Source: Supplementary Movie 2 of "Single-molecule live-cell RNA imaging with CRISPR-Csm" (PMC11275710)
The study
The authors develop a way to see single, unmodified endogenous mRNA molecules in living cells. A catalytically inactive, GFP-tagged, RNA-targeting CRISPR-Csm complex is expressed with many guide RNAs that tile one mRNA, so that many GFPs gather on each molecule. They use it to study how different mRNAs behave.

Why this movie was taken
It follows MAP1B mRNA, which encodes a microtubule-associated protein, in live, untreated human U2OS cells. Cells were nucleofected with plasmids for the Csm complex (nuclear localisation signals removed) and for 48 guides against the MAP1B 3'UTR, and imaged about 48 h later. The single greyscale channel is GFP: small bright spots report putative individual MAP1B mRNAs; complex without guides gives an even, diffuse signal. Widefield microscopy, 100x objective, one panel. Recorded at 10 frames per second according to the caption; the printed clock runs from 0.0 to 79.8 s, and many frames in the file appear to be duplicates. Scale bar 10 µm.

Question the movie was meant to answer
How do individual MAP1B mRNAs behave over time in a living cell, and where are they in the cell?

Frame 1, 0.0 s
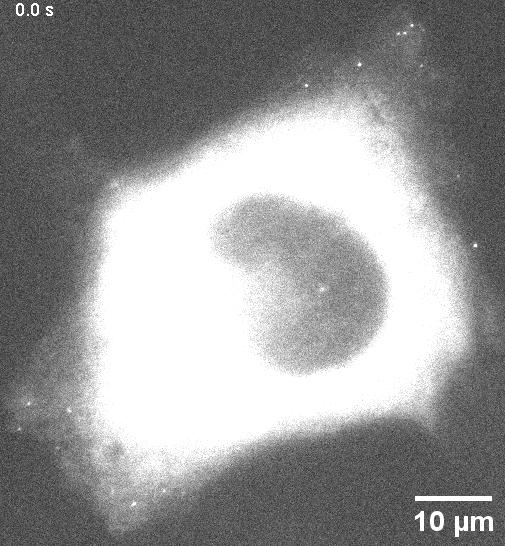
This living U2OS cell, derived from a human osteosarcoma, carries GFP-tagged, catalytically dead Csm complexes whose 48 guides tile the 3'UTR of MAP1B mRNA. A transcript that binds many complexes should stand out as a diffraction-limited spot above unbound complex. MAP1B protein binds microtubules, and in other systems mRNAs reach distant cytoplasm by diffusion or by motor transport along microtubules, pausing when they are tethered or anchored. The movie asks which of these behaviours single MAP1B mRNAs show, and where.

At the start the cell is spread and angular, with an intact, indented nucleus. The cytoplasm is filled with GFP, mostly excess free complex, while the nucleus stays much dimmer, as expected for a large assembly without nuclear localisation signals. About a dozen putative mRNAs lie in the thin margins and protrusions, including a small cluster at one far tip, so some transcripts have reached the periphery tens of micrometres from the nucleus. This does not yet show peripheral enrichment, because the thick perinuclear cytoplasm is saturated and would hide any spots there. One spot overlies the nucleus; in widefield it could be inside it or in the cytoplasm above or below. A single frame cannot tell moving mRNAs from anchored ones.

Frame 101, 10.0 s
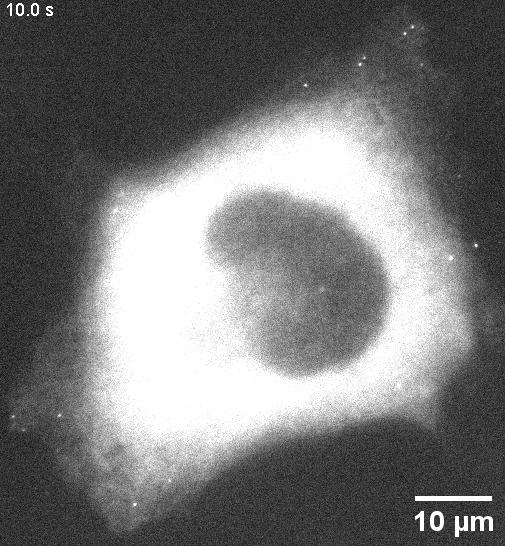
One MAP1B mRNA makes fast, straight, reversing runs, which is strong evidence for motor transport, while its neighbours stay put. The innermost of the three far-tip transcripts leaves at about 3.6 s and travels some 5 µm toward the cell body in 3 s. It turns at 6.8 s, goes back about 2 µm, turns again at about 8 s, and by 10 s is running inward right beside a stationary mRNA of the upper protrusion. Each leg averages about 1.6 µm/s along nearly the same line. Free diffusion at a typical 0.1 µm²/s would wander only about 2 µm in ten seconds and would not hold a line. Dynein inward and a kinesin outward on microtubules would explain the reversals, though neither is labelled; in NIH/3T3 cells, the kinesin KIF1C carries single reporter mRNAs toward protrusions at about 2.6 µm/s (PMC8594469).

The transcripts at the right margin, in the upper protrusion and in the lower tip shift by only about 0.1-0.2 µm, so they are probably anchored, perhaps to cytoskeleton or membranes. In the left protrusion, mRNAs rearrange by a micrometre or two, without a clear run. The spot over the nucleus also holds its place, suggesting tethering but not settling its depth.

Diffuse GFP fades throughout, most likely by photobleaching, so the bright spot inside the right margin may have been unmasked rather than newly arrived.

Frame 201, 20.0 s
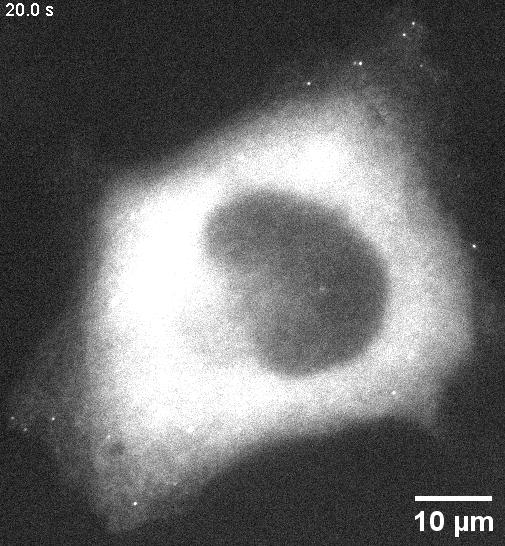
The shuttling MAP1B mRNA of the upper protrusion alternates between holding and running, so one transcript can switch states within seconds. It passes the stationary mRNA at about 10.5 s, stops 1-1.5 µm beyond it, and holds within about 0.1 µm from 11.6 to 15 s. It then runs roughly 4 µm toward the cell body by 17.4 s, at about 1.6 µm/s, reverses, and retraces the same line outward to lie beside the stationary one again at 20 s. Retracing one line in both directions suits a cargo that engages opposing motors on one microtubule or bundle. The two spots merge as they pass, so identity across that crossing is inferred.

The spot inside the right margin creeps inward by 1-2 µm, then is lost at about 15 s. It probably left focus or entered brighter cytoplasm, since decay or guide loss would be hard to distinguish here. A transcript visible near the lower right corner from about 12 s wanders along the margin and ends roughly 2 µm away, a range that diffusion alone could produce.

The right-margin, lower-tip and nucleus-overlying mRNAs remain within about 0.3 µm over this interval, strengthening the case for tethering. Diffuse GFP keeps bleaching.

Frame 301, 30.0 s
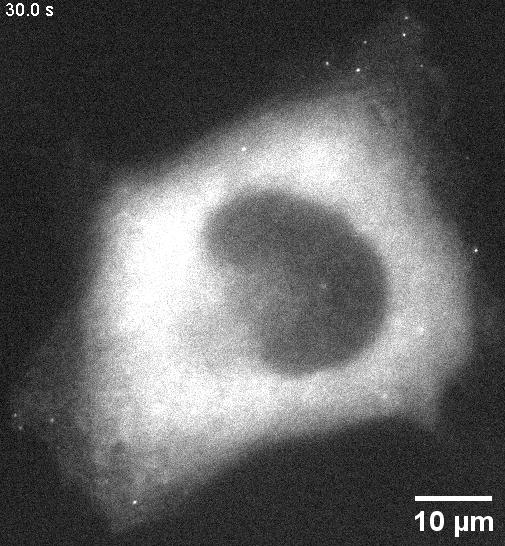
Two MAP1B mRNAs now finish outward runs and stop, which suggests that transport can end in anchoring. The shuttling transcript passes its stationary neighbour and continues about 3 µm toward the tip by 22 s, completing an outward leg of roughly 8 µm that began at about 17.5 s, then barely moves. At the base of the upper protrusion, a transcript that had been still advances about 3.6 µm along the cell edge toward the tip between 20 and 25 s, then also stalls. It moves in two bursts at roughly 1-1.5 µm/s with a pause of about 2 s between, a pattern that resembles motor-driven run and pause. Both runs are straight and nearly parallel, as if following aligned microtubules, which are not labelled.

The mRNAs at the lower tip and inner far tip barely move, whereas the outer far-tip one shifts about 1 µm inward and is lost at about 25 s. The right-margin mRNA shifts about 0.5 µm around 22-23 s and then holds, and the "still" upper-protrusion one creeps nearly 1 µm inward, so their anchors probably move or yield. The lower-right mRNA wanders out and back within about 2 µm, favouring diffusion there.

A bright mRNA also becomes visible in the thicker upper-left cytoplasm by 23 s and lingers locally, probably entering focus or being unmasked as free GFP bleaches. Detectable transcripts are therefore not restricted to the periphery.

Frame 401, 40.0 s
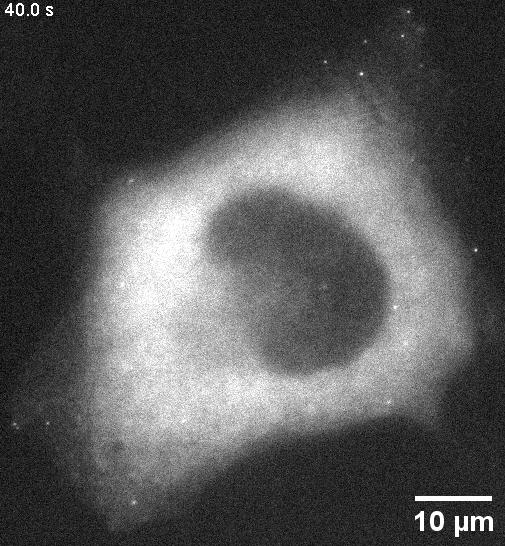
MAP1B mRNAs are now detectable through more of the cell body, which argues that they populate the cytoplasm broadly. As free GFP bleaches, two transcripts appear in the thick cytoplasm, one left of the nucleus and one below it; both are clear from about 37 s and stay within roughly 1 µm, so they were probably unmasked rather than newly arrived.

Right of the nucleus, a transcript visible from about 32 s lingers, and a second joins it by about 37 s. A third appears at the nuclear edge at 39.2 s while both are still visible, so it is a separate molecule coming into focus rather than one of them after a run. The first two then blur and fade by 40 s, which suggests quick motion, or drift out of focus.

The bright upper-left mRNA drifts nearly 2 µm to the cell edge by 35 s, then is lost. The one seen later at the upper-left corner was already there at 33 s, so it is a different molecule.

In the upper protrusion, mRNAs end within about 1 µm of where they began, with no further long run: the two that stopped by 25 s stay where they stopped. The right-margin, lower-tip and nucleus-overlying transcripts remain tethered.

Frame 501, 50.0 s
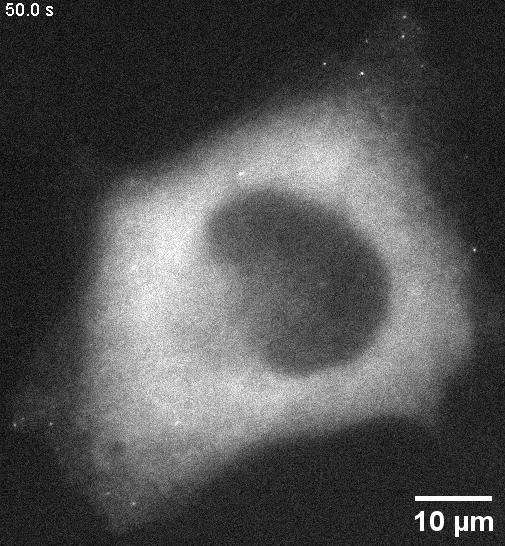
MAP1B mRNAs now differ by location: most peripheral ones stay anchored, while several in the thicker cell body roam. The transcript left of the nucleus wavers, then drifts about 2.6 µm toward it, mostly after 45 s. This range fits diffusion, so its earlier confinement was not firm tethering. At the lower-right margin, an mRNA works inward by about 4 µm by 48 s, if it is one molecule, then is lost. The transcript below the nucleus stays within about 1.5 µm.

Right of the nucleus, two mRNAs lie near the places of the earlier pair again by 41 s, and others appear and vanish within seconds, including a pair at 46.8 s. They probably move through the focal plane, so a spot that vanishes here need not have travelled far or decayed. A bright mRNA above the nucleus shows at 43 s and again at 50 s in nearly the same place, perhaps one molecule shifting in depth.

Most upper-protrusion, right-margin and lower-tip transcripts move 0.2 µm or less. The nucleus-overlying one shifts about 0.4 µm and dims, consistent with continued bleaching.

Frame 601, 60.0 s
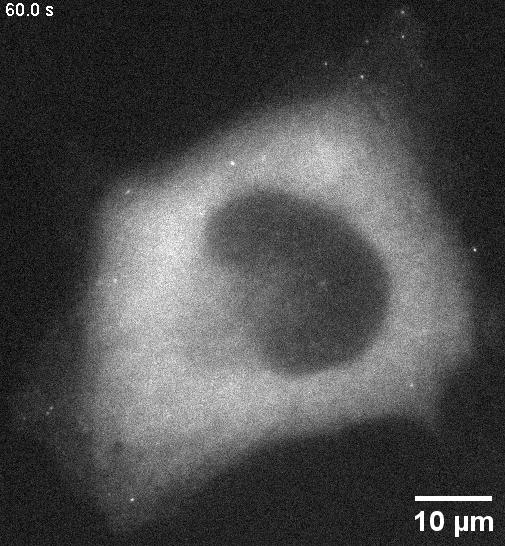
MAP1B mRNAs in the cell body keep roaming without a lasting direction, which favours diffusion over sustained motor transport. The transcript left of the nucleus reverses its earlier inward drift and zigzags about 3 µm back toward the cell edge. The bright one above the nucleus wanders continuously: it moves roughly 2.5 µm outward between 53 and 55 s, then turns back, ending under 2 µm from its start. Its steps imply roughly 0.2-0.3 µm²/s, plausible for a diffusing mRNP and unlike the straight runs seen earlier in the upper protrusion.

At the upper-left edge, one transcript drifts 1-2 µm and stays visible until about 59.4 s. A second, fainter spot about 3-4 µm farther along the edge is already present from about 58 s, then sharpens and holds from 59.8 s. These are two molecules, so no run is needed; the second probably came into focus or slowed as it was captured.

In the left protrusion, mRNAs rearrange and two end within 1 µm of each other. The right-margin and nucleus-overlying mRNAs hold still, whereas the lower-tip and two upper-protrusion ones shift 0.5-0.7 µm, suggesting compliant or slipping tethers.

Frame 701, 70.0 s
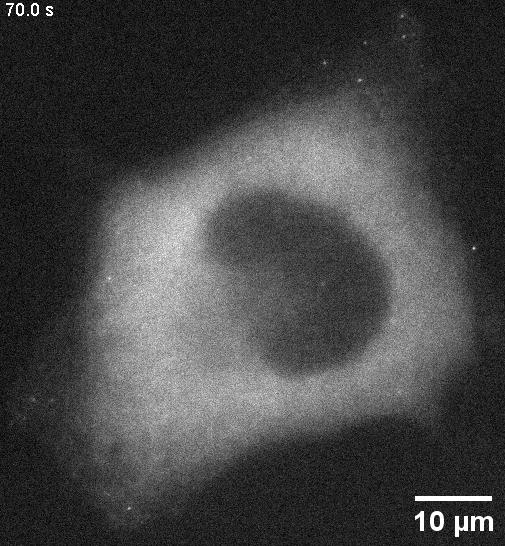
MAP1B mRNAs show that "anchored" and "mobile" are not fixed classes. The lower-tip transcript, almost still for most of the movie, creeps about 1.2 µm farther toward the tip, mostly by 65 s, then nearly stops. This averages roughly 0.2 µm/s, slow for a motor run, so its anchor probably slips or is carried by moving cytoskeleton. Conversely, the roaming transcript left of the nucleus ends only 0.8 µm nearer the cell edge and moves less than 0.5 µm after 65 s, perhaps because it has been captured.

At the upper-left edge, an mRNA holds within about 0.2 µm through 66.8 s, then is gone by 68.4 s. The bright one above the nucleus wanders, dims and is lost by 70 s, while others appear only briefly in the thick cytoplasm. Movement out of focus or bleaching explains these losses more readily than decay.

The right-margin and nucleus-overlying mRNAs still hold; those in the upper protrusion shift up to 0.6 µm, while left-protrusion spots rearrange again.

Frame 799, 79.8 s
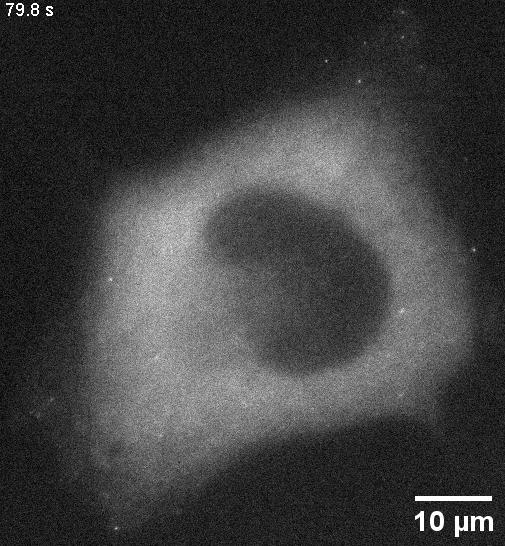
The lower-tip MAP1B mRNA makes a persistent outward journey after a minute of confinement, so it now looks transported rather than merely slipping on an anchor. It advances about 3 µm to the very end of the tip, in one burst from about 71 to 73.6 s, a pause of some 3 s, and a second burst from about 76.6 s to the end, each averaging roughly 0.5 µm/s. With its earlier creep, that makes over 4 µm in one direction. Diffusion would usually double back and retrograde actin flow would carry it inward, so slow, interrupted motor transport is plausible, though it is slower than the runs in the upper protrusion and the microtubules are unseen.

The transcript left of the nucleus stays within about 0.7 µm, supporting capture. The right-margin and upper-protrusion mRNAs end within about 0.5 µm of where they were. In the thick cytoplasm, transcripts still appear only briefly, including a bright one beside the nucleus at the end, probably through focal entry.

The nucleus-overlying mRNA is dim, probably through bleaching, but still holds its place at the end. Its tether therefore lasts the whole movie, while its depth remains unresolved.

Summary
Catalytically dead Csm complexes carrying GFP appear to accumulate on individual MAP1B transcripts through guides tiling the 3'UTR, while excess complex fills the cytoplasm and largely stays out of the nucleus. At 0 s that excess masks transcripts in the thick cell body. As it fades, probably by bleaching, mRNAs emerge there, clearly by 37-40 s.

The transcripts switch among three behaviours. Some are held locally: the right-margin mRNA stays within about 0.7 µm for 80 s. Others wander back and forth, such as the one above the nucleus at 50-60 s, as diffusion at 0.2-0.3 µm²/s would produce. A few run. The clearest leaves the far tip of the upper protrusion at 3.6 s and shuttles inward and outward along nearly straight lines, at about 1.6 µm/s and over legs of 2-8 µm, then stops at 22 s and stays to the end. A neighbour advances about 3.6 µm outward at 20-25 s and also stops. The lower-tip mRNA was confined for about 60 s, then moved over 4 µm to the very tip. Motor transport is likely for the shuttling mRNA and plausible for the others, but no motor or microtubule was seen.

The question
The movie answers this partly. MAP1B mRNAs occur in distal protrusions, along margins and in the perinuclear cytoplasm (0, 40 and 60 s). Some remain confined (right margin, throughout), some roam (the cell body, 50-60 s), and some make directed runs (3.6-25 s in the upper protrusion, and the slower 60-79.8 s journey in the lower tip). Several transcripts changed behaviour, and the shuttling one also changed direction repeatedly.

The movie cannot establish peripheral enrichment, because early saturation and widefield haze hide transcripts in thick regions. Bleaching and focal loss prevent lifetime measurement, and identities are uncertain in the thick cell body and where spots cross. This single cell also lacks an independent RNA label, so spot identity rests on the study's controls.

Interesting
First, the shuttling mRNA reversed several times along much the same line, and both it and its neighbour ended in stalls lasting about 55 s. Opposing motors on one mRNP, with anchoring between runs, would explain this. In NIH/3T3 cells, the kinesin KIF1C carries single reporter mRNAs toward protrusions at about 2.6 µm/s (PMC8594469); whether it carries MAP1B mRNA is a guess. My confidence is high for the motion and moderate for the motor mechanism. Microtubule co-imaging, nocodazole, and separate inhibition of dynein and kinesins would test it.

Second, an upper-protrusion mRNA crept inward, about 2 µm between 20 and 80 s if it is one molecule, while its neighbours held position for most of that time. It might ride actin flow, a drifting organelle or a slipping tether. Confidence is low to moderate. Labelled actin and ER, with actin-flow inhibition, would separate these; puromycin would ask whether translation contributes to anchoring.

Third, a spot over the nucleus drifted less than 1 µm and, though dimming, kept its place to the end. It could be a cytoplasmic mRNA held near the nuclear envelope, or nuclear RNA bound by the little complex that enters. Its persistence is clear but its depth is not. Confocal z-stacks with an envelope marker, and intron/exon FISH in the same cell, would decide.

